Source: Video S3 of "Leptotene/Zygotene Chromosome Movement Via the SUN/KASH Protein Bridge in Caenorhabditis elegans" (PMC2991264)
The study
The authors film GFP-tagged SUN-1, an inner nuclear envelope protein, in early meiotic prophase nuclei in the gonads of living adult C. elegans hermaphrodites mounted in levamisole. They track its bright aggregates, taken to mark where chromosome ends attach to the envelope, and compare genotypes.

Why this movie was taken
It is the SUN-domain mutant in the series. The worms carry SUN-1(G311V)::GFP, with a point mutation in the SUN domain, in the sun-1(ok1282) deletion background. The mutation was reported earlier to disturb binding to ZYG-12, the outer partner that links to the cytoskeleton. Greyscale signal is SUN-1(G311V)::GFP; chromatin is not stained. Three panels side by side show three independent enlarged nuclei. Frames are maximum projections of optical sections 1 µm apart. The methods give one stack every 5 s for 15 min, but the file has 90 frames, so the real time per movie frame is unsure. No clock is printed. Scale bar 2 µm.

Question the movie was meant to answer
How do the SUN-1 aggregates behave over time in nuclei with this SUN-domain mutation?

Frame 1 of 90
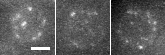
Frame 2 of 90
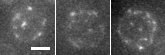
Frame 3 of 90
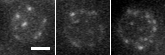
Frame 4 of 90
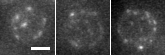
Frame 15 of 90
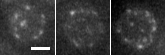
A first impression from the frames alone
SUN-1 still forms lasting foci when those foci no longer travel or merge. The mutant protein gathers into distinct envelope foci from the first frame. Nearly all keep their neighbours to the last; in the right nucleus the lowest, interior and outer-flank foci end about where they began. Established work: wild-type aggregates roam, fuse and split through ZYG-12 and dynein. Inference: building or holding an aggregate needs less SUN-1–ZYG-12 coupling than moving it. The many small separate foci may then be what remains when motion no longer brings them together, so large wild-type patches would be a product of movement. Force and chromosome ends are not seen here.

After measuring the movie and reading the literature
Uncoupled mutant foci persist but barely move
In three worm nuclei whose envelope protein SUN-1 is poorly linked to the cell's motors, the protein still gathers into many spots, most of which stay nearly fixed and apart, as the source paper already reports.

In worm meiosis SUN-1 gathers at chromosome ends in the inner nuclear membrane, grips ZYG-12 outside, and dynein pulls the pair about. G311V weakens that grip. Do foci still form and last without travelling?

What cannot be tested here comes first: there is no chromosome-end marker, no depth, no graded coupling and no dynein or ZYG-12 depletion in this set. Cause and mechanism are therefore inferred.

What is seen: in 3 of 3 nuclei the arrangement of foci is recognisable from first to last block of frames, with correlations of 0.71-0.87 after registration. Of 41 foci in the first block, 29 could be linked through the movie, with median net shifts of 0.09-0.17 µm and no linked pair merging. The same code finds motion in wild type: median steps of 0.25-0.33 µm against 0.05 µm, and at most one focus linked per panel. Unregistered correlation agrees.

Evidence against a sweeping version: one focus on the right flank of the left nucleus moves steadily by about 0.75 µm past stationary neighbours; 12 of 41 foci were not linked; only 56% of linked foci in the middle nucleus keep their nearest neighbour; interior foci there increase; and neighbouring peaks lie within 0.41-0.53 µm, so hidden fusions or splits are possible. One htp-1 panel is also nearly static, so stability alone is not specific to G311V.

The source paper already reports the result: 7.8 aggregates, constant in number, restrained, without exchange, zero fusion or splitting in eight of eight nuclei, and wild-type patches brought together by movement. Later papers supply what the movie lacks: dynein RNAi with normal SUN-1 gives numerous small aggregates, jf18 aggregates are said not to collide, ends remain attached, and MJL-1 stays at the envelope in jf18. So lost movement is the best account of small, separate foci, at about 0.85. The wording that assembly needs less coupling goes further than any measurement here, about 0.5, which is why the interpretation is scored partly supported.

The count offers one weak lead. Foci found in both odd and even frames number 13-17 in two of three nuclei, above 12 pairing centres, but at a strict cut only the right nucleus still reaches 11-14. Staining HIM-8 and the ZIM proteins with SUN-1(G311V) would decide. Overall: real, ordinary and already in the source paper.

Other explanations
1. Stillness from mounting or focus: same measures in wild type give about five-fold larger median steps, though in different worms. About 3% as main cause.
2. G311V itself weakens clustering, independent of motion: not excluded by this movie; dynein RNAi with normal SUN-1 producing small numerous aggregates argues against it as main cause. 7% main, 20% contributing.
3. Premature nonhomologous synapsis pins the ends, as the paper argues for htp-1, where one panel is also nearly static: not separable here. 5% main, 25% contributing.
4. Some foci are not chromosome ends: no co-label; cannot be excluded.
5. Merging below resolution or in depth is missed: neighbouring peaks lie as close as 0.41-0.53 µm, so small fusions or splits could be hidden in a 2D projection.

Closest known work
Nearest: PMC2991264 (source, opened): same strain, same result with counts and tracks. Left as new: nothing firm.
PMC3649994 (Labrador 2013, opened): jf18 tracks stay round a fixed position, mean arc 26 degrees; dynein or dynactin RNAi gives numerous small aggregates instead of fewer large ones. Same inference on size; the size statement is for dynein loss.
PMC9908027 (MJL-1 2023, opened): HIM-8 speed 18.7 nm/s in jf18, 59.8 in wild type; MJL-1 localisation survives jf18 and ZYG-12 loss. Differs: pairing-centre protein tracked.
PMC3591285 (Woglar 2013, opened): SUN-1 aggregates in jf18 'do not collide'; stained with HIM-8.
PMC5920155 (Link 2018, opened): HIM-8 tracking in jf18; ends stay attached.
PMC4896190 (opened): background on aggregate formation, PLK-2 dependence.
Sato 2009 (PMC2825574) and Wynne 2012 (PMC3255982): tried, not in the open collection; leads only.

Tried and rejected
A check failed on a library argument. Registered correlation discriminated badly for one wild-type panel (about 0.9 between blocks, probably border or bright-patch alignment), so it was repeated unregistered. The centroid tracker hopped between foci (end separation 0.0 µm) and was replaced by peak linking, which in turn drops faster foci, including the left-nucleus mover. No absolute speeds: seconds per frame unknown. No µm values from the htp-1 movie, whose scale bar looks inconsistent with nuclear size. The over-12 count was tested by odd/even frames and is threshold dependent.

